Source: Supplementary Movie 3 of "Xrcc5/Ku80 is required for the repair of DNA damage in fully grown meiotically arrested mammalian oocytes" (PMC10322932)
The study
The authors delete Xrcc5, which encodes the DNA end-joining protein Ku80, in mouse oocytes, cause DNA double-strand breaks with the topoisomerase II inhibitor etoposide, and compare damage, repair and meiotic maturation with wild-type oocytes.

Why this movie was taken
It is the wild-type (Xrcc5 fl/fl; Gdf9 +/+), lowest-dose condition in a series of 0 to 100 µg/ml etoposide. Fully grown oocytes, collected at the germinal vesicle (intact nucleus) stage, were held in meiotic arrest with IBMX for 3 h while exposed to 5 µg/ml etoposide, then released from arrest and filmed maturing in vitro. Single greyscale bright-field view of a group of oocytes; no fluorescent marker is evident in the frames supplied. Images were taken every 5 min; total duration is not stated and no clock or scale bar is evident. The file contains many repeated frames.

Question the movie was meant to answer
After this treatment, do wild-type oocytes change in nuclear appearance or overall shape once released from arrest, and if so, when and in how many?

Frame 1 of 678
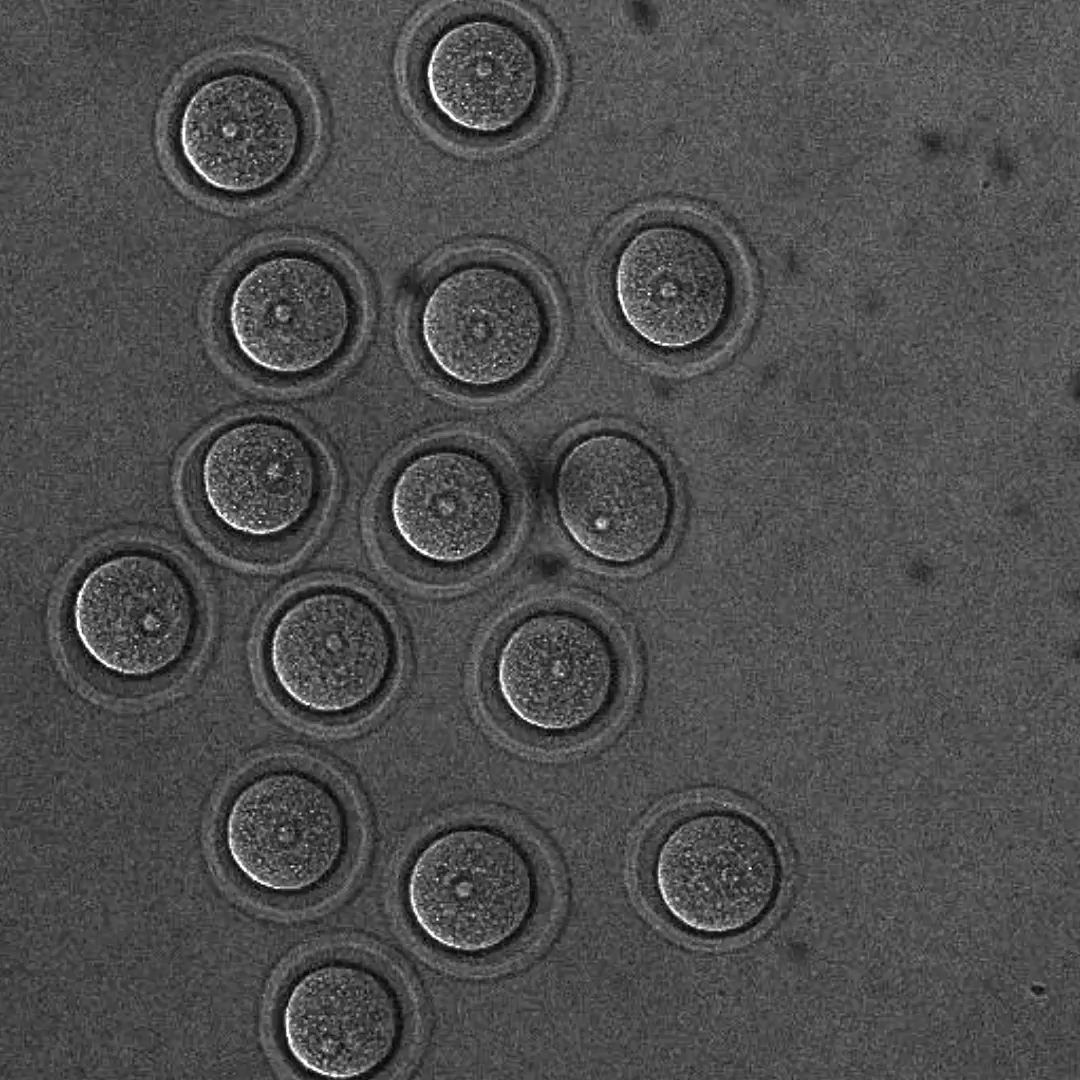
These are fifteen fully grown mouse oocytes, each a single large cell inside its zona pellucida, held at prophase I with the nucleus (germinal vesicle, GV) probably still intact. About thirteen show one compact round body, the nucleolus, seen here by refraction alone. In most it lies near the cell centre, but in one slightly oval oocyte it sits close to the cortex. In the remaining two I cannot find it with confidence, so they may be out of focus or already past GV stage. No oocyte has a polar body I can identify.

In other work, high cAMP keeps CDK1–cyclin B inactive; IBMX sustains this by blocking phosphodiesterase. Once it is washed out, PDE3A lowers cAMP, CDK1 activates, and the envelope and nucleolus disassemble (GV breakdown). A spindle then forms, moves to the cortex, and half the homologous chromosomes leave in a small polar body hours later.

Etoposide traps topoisomerase II on cut DNA, leaving double-strand breaks. Fully grown oocytes are known to have a weak G2/M DNA damage checkpoint, so modest damage often fails to stop GV breakdown, while heavier damage can delay it or block polar body extrusion. These cells retain Ku80, so end joining is available. Breaks themselves are invisible here; nucleolar loss and polar bodies will be the readouts.

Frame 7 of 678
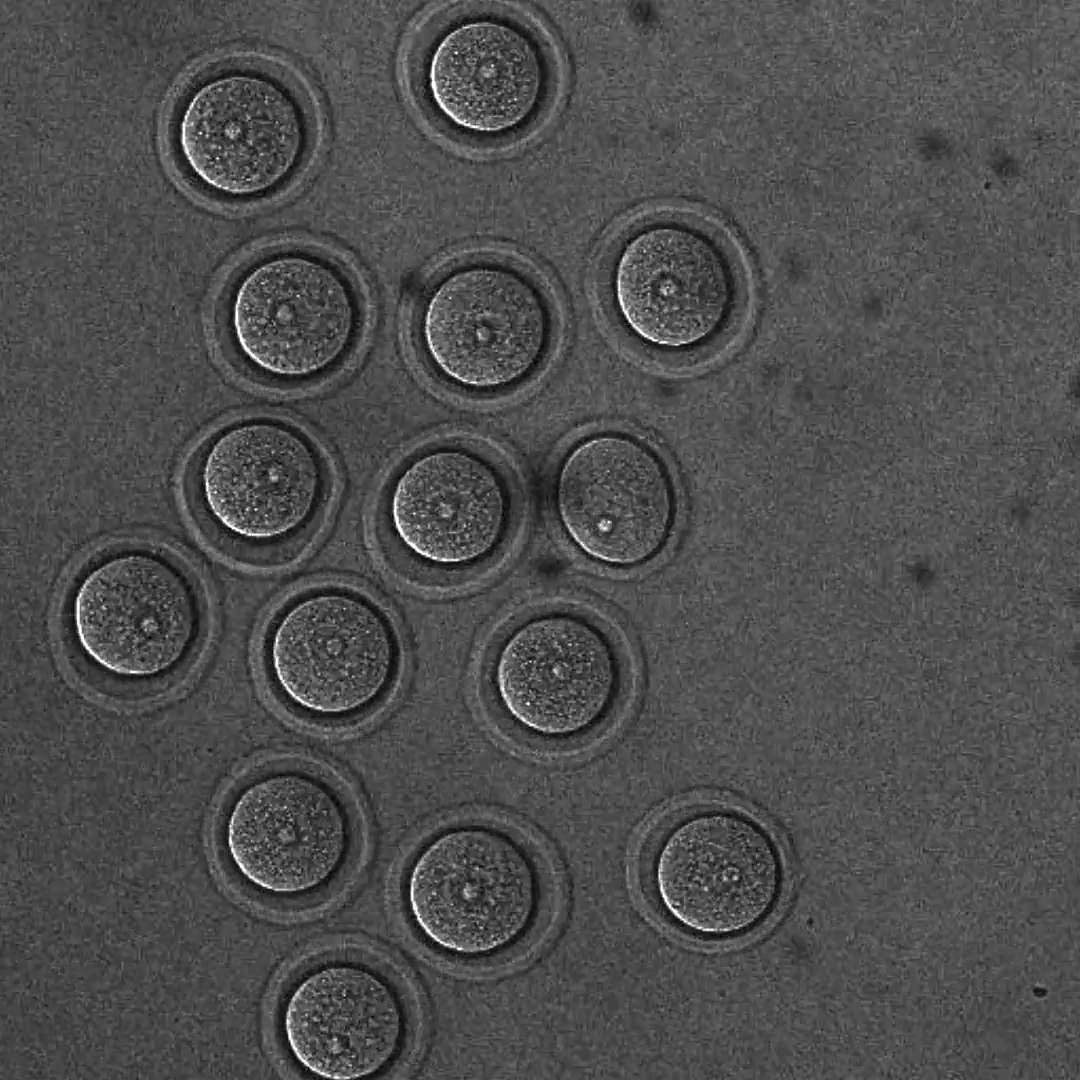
The oocytes are still at the GV stage: no nucleolus has been lost and no polar body has appeared. The two cells I could not stage before, the lowest oocyte and the outlying one beside the bottom pair, now each show a nucleolus-like body, off-centre by roughly a third of the cell radius in both. A nucleolus would not be rebuilt at this stage, so these nuclei have probably just come into focus. That corrects my earlier doubt: all fifteen are probably GV stage, none clearly past it.

The other nucleoli stay compact, with only small changes in sharpness and position that may be focus or slight movement of the nucleus.

Only two new images separate this frame from the first, about 10 min. In undamaged mouse oocytes GV breakdown commonly takes about 1–2 h after IBMX removal, while cAMP falls and CDK1 activates. An intact GV this early therefore does not show a damage-induced delay.

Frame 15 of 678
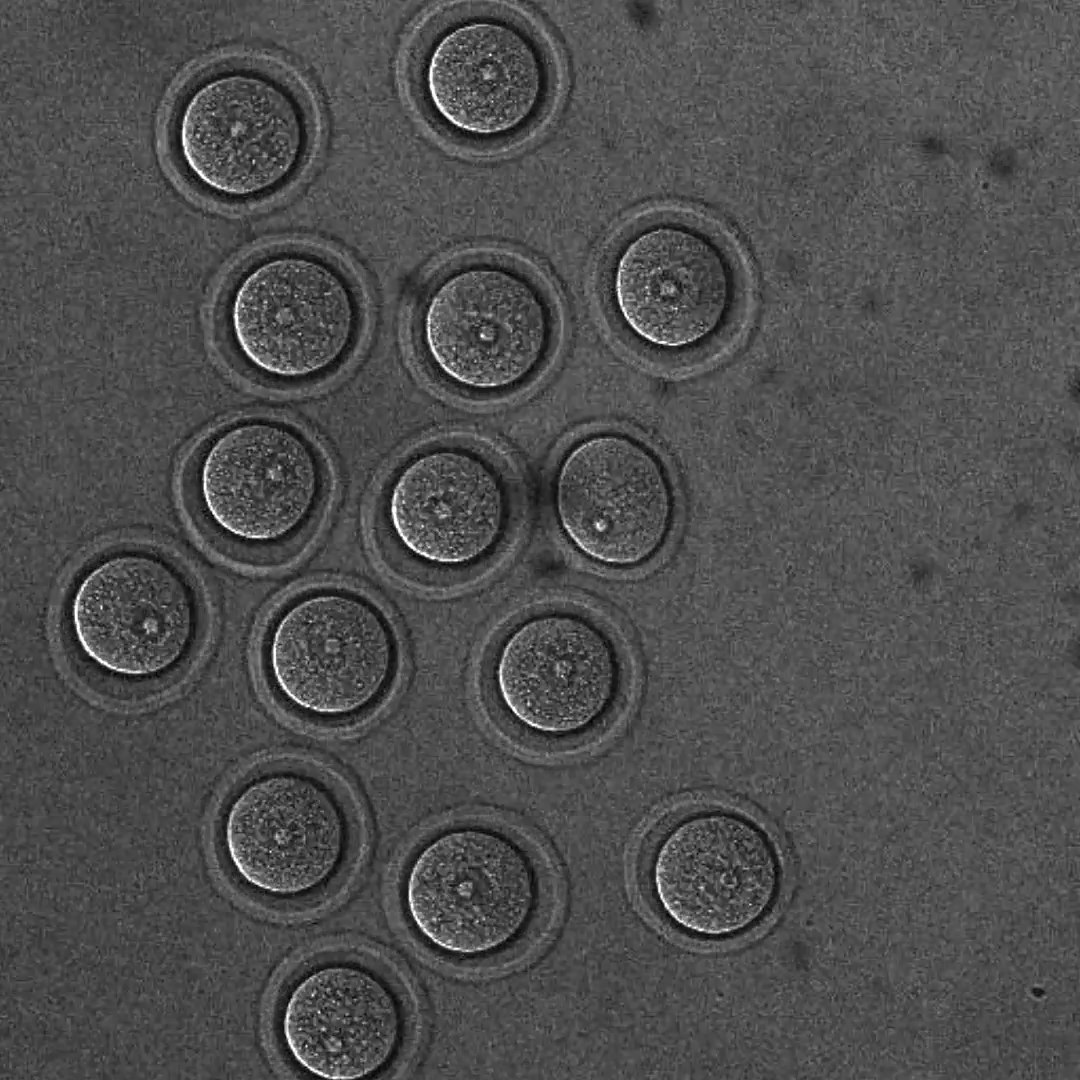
The oocytes are still at the GV stage: all fifteen keep a visible nucleolus and none has a polar body. Since the nucleolus normally disassembles around GV breakdown, this suggests that CDK1–cyclin B activity has not yet crossed the threshold for nuclear entry into M phase in any of them. Some nucleoli look fainter, as in the uppermost left oocyte, but they sharpen and blur without steady loss, so this is not dissolution.

Nucleoli shift by only a fraction of their own width, and the cytoplasmic granules rearrange slightly. In other mouse oocytes, actin-driven stirring of the cytoplasm jostles the nucleus this way, which may be happening here, though focus changes could contribute.

At most about 70 min have passed since the first frame. It is probably much less, because 678 frames without repeats would span over 56 h, far longer than meiotic maturation. The intact GVs therefore still say nothing about a damage-induced delay.

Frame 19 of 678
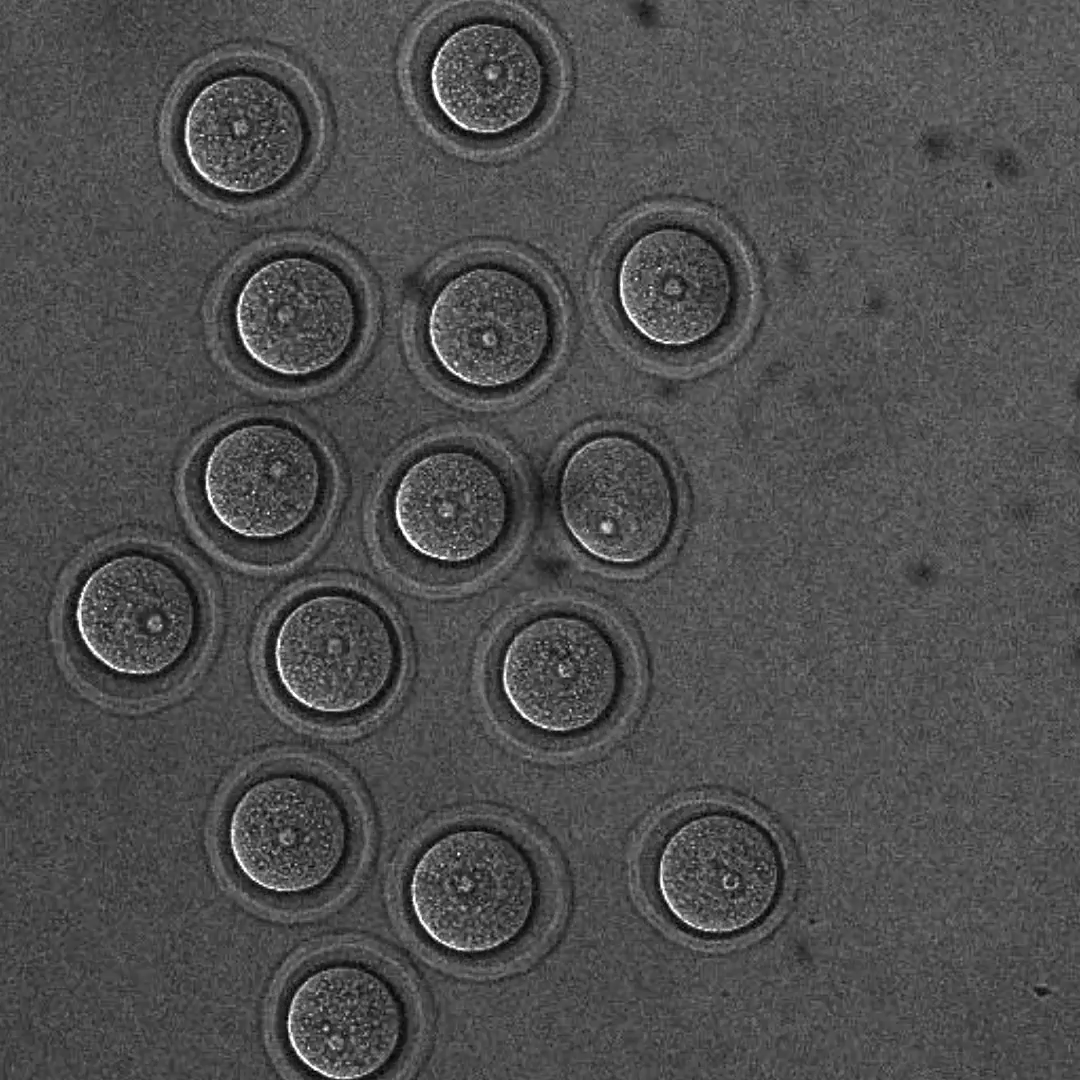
All fifteen oocytes remain at the GV stage. Each still has a compact nucleolus and none has a polar body, so there is no sign yet that CDK1–cyclin B has triggered nuclear disassembly in any of them. The oval oocyte keeps its nucleolus near the cortex, and in the others the nucleolus becomes a little sharper or fainter without shrinking or breaking up. The cells also keep their outlines, with no cortical bulge and no visible shrinkage.

The cytoplasmic granules have rearranged, while each nucleolus has barely moved within its cell. That would fit living cytoplasm being stirred around an intact nucleus, though slight refocusing could also alter the granule pattern. The whole group has shifted together, which is drift rather than cell movement.

At least one image in this interval is a repeat, so less than the nominal 20 min has probably passed. That is too little to separate a normal lag after IBMX removal from a damage-induced delay.

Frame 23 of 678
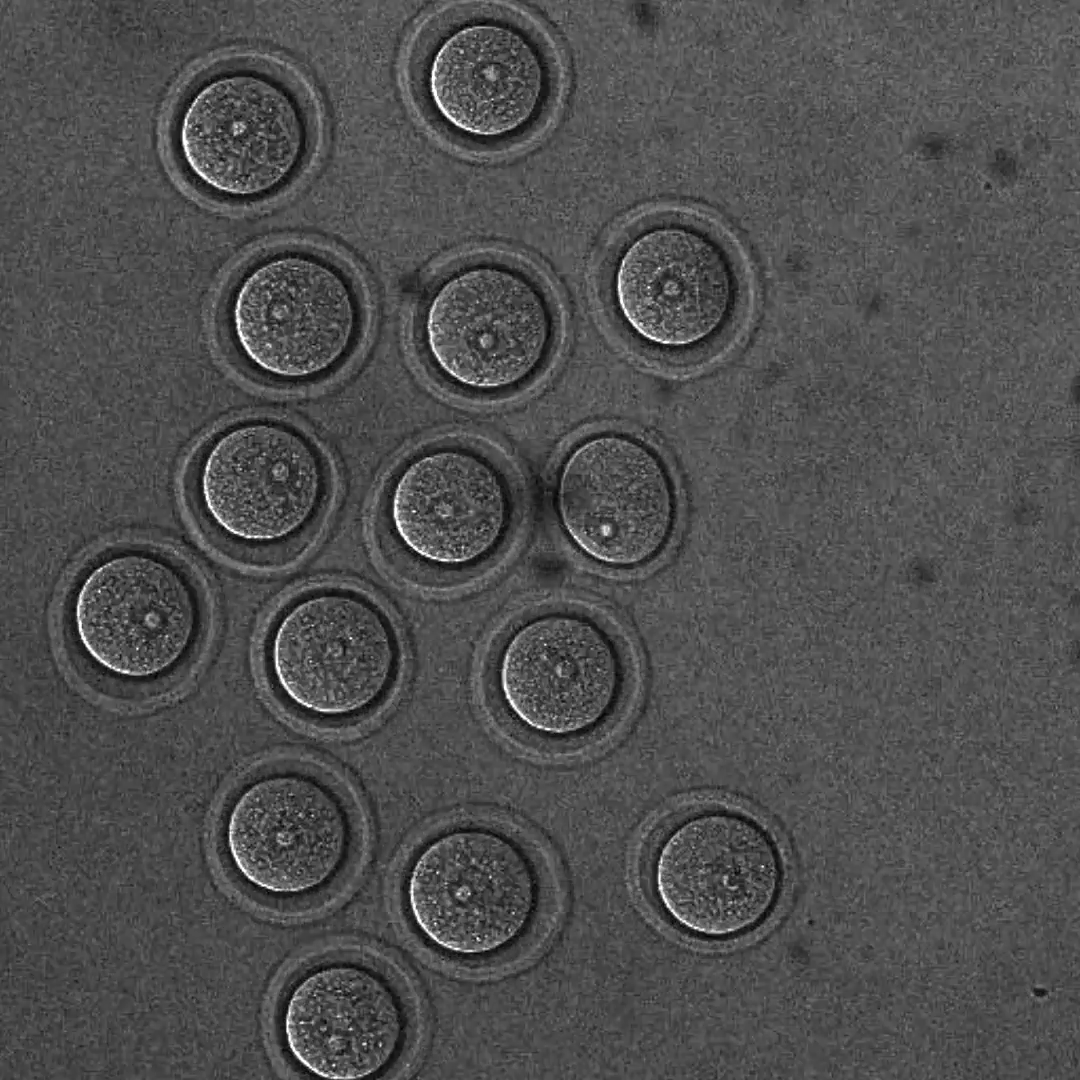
No oocyte has visibly entered M phase: all fifteen still hold a discernible nucleolus, none has a polar body, and their outlines are unchanged. CDK1–cyclin B therefore probably remains below the level that dismantles the nucleus.

The nucleoli change in both directions. The uppermost left oocyte, whose nucleolus had looked faint, now shows it as a sharp bright spot, which supports the earlier reading that it was not dissolving. A few others are less distinct, including the oocyte just left of the oval one, the cell below and to its left, and the outlying lower cell. Each still keeps a body in the same place, so I would put this down to the nucleus tilting or moving in depth, or to focus, rather than to early breakdown. Those cells would need to lose the nucleolus and not regain it to count as GV breakdown.

At most 20 min have passed, so this still cannot indicate a damage-induced delay.

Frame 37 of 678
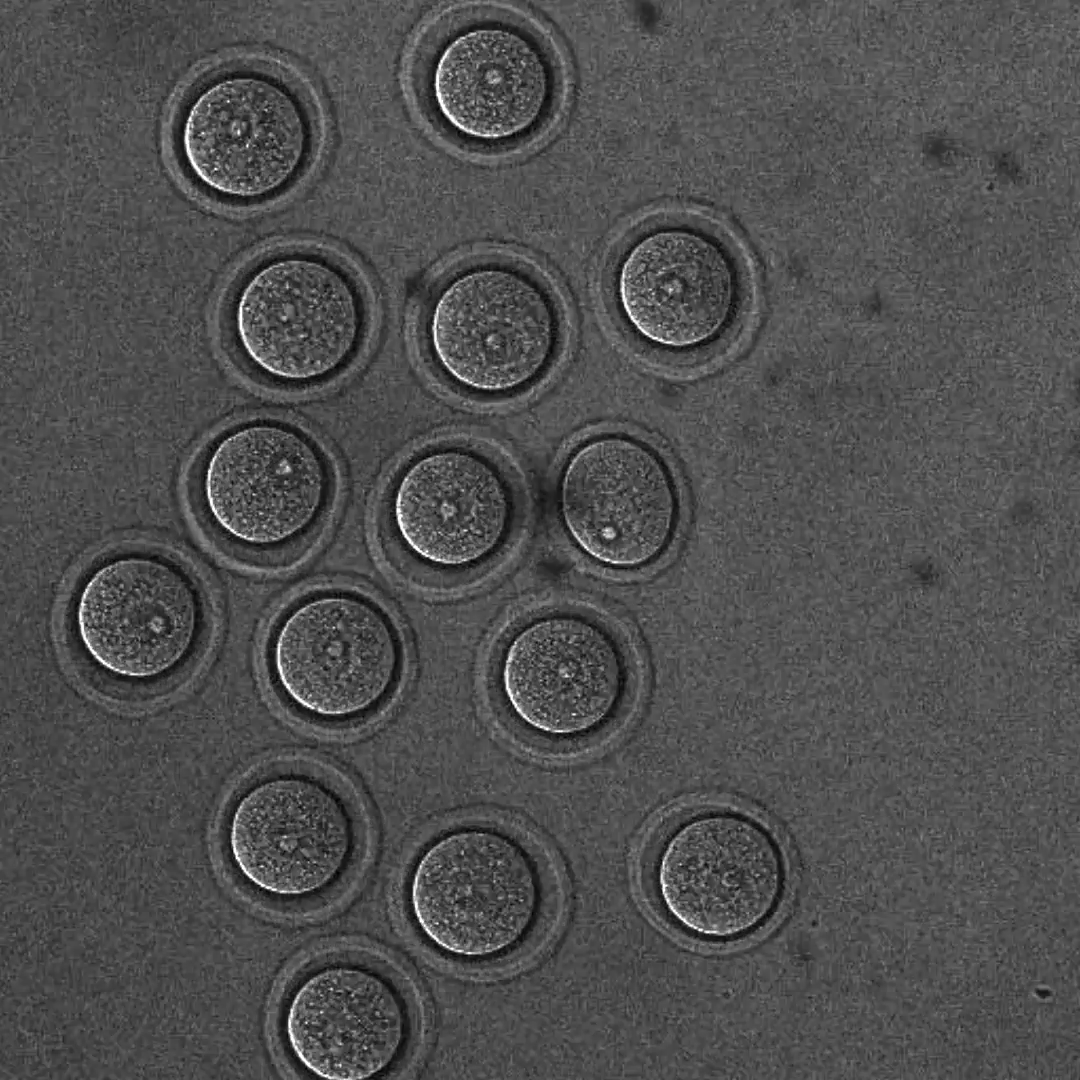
The first oocytes are now probably entering GV breakdown, about 45 min after filming began. The strongest candidates are the cell just above and to the right of the lowest oocyte and the lowest oocyte itself. In the first, the nucleolus stayed compact for most of this interval, dimmed, and in the latest image is only a trace among the cytoplasmic granules. In the lowest oocyte a fainter body was still visible one image, 5 min, earlier and can no longer be made out. Both losses need to persist before they can be scored, because nuclear movement or focus could also hide a nucleolus.

If they persist, they would fit CDK1–cyclin B crossing its threshold and dismantling the nucleolus and envelope. The other thirteen still show a nucleolus, less distinct in the cell above the lowest oocyte and in the outlying one. Two that had blurred, the oocyte left of the oval one and the cell below it, have regained a distinct body, confirming that fading alone is not breakdown.

No polar body or whole-cell shape change is visible. Losses beginning within the first hour give no sign of a strong delay, although the gap between IBMX release and the first image is unknown.

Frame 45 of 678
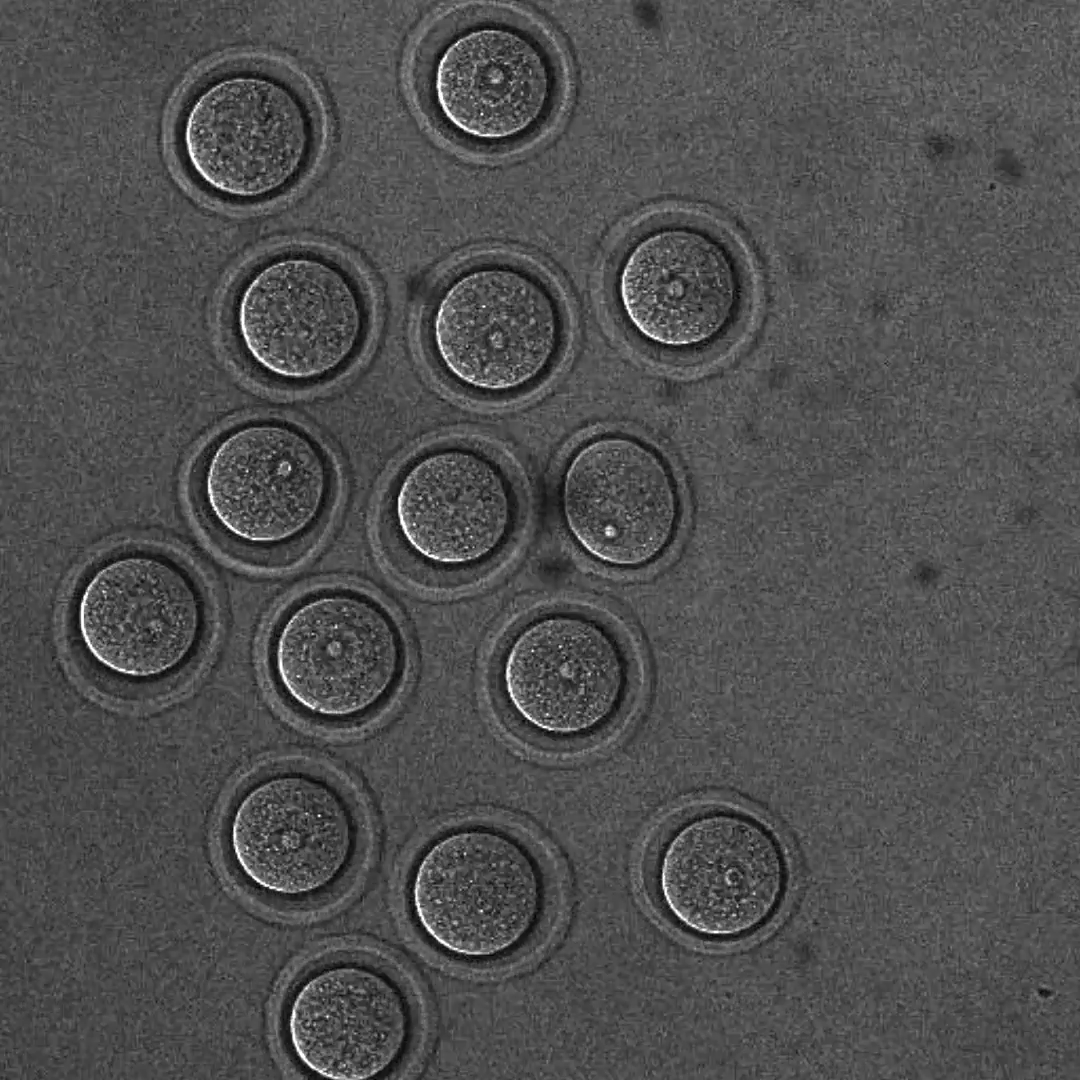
The oocytes are now entering M phase one by one: about 55 min after filming began, five of the fifteen have probably undergone GV breakdown. The cell above and to the right of the lowest oocyte, and the lowest oocyte itself, have not regained a nucleolus. Three more have lost theirs: the uppermost left oocyte, the one below it, and the one left of the oval cell. In this last cell, a distinct nucleolus turned faint and then disappeared over two successive images, about 10 min.

Such abrupt, unsynchronised loss suggests each oocyte crosses its own CDK1–cyclin B threshold. In other work, feedback through CDC25 and WEE1/MYT1 makes that step switch-like, and CDK1 then drives disassembly of the lamina, nuclear pores and nucleolus.

The leftmost oocyte's nucleolus is fading, while nine remain visible. The outlying cell and the one above the lowest oocyte still hold theirs, so they remain at GV stage.

If these losses last, this etoposide dose does not block entry in every cell. No polar body or shape change is visible.

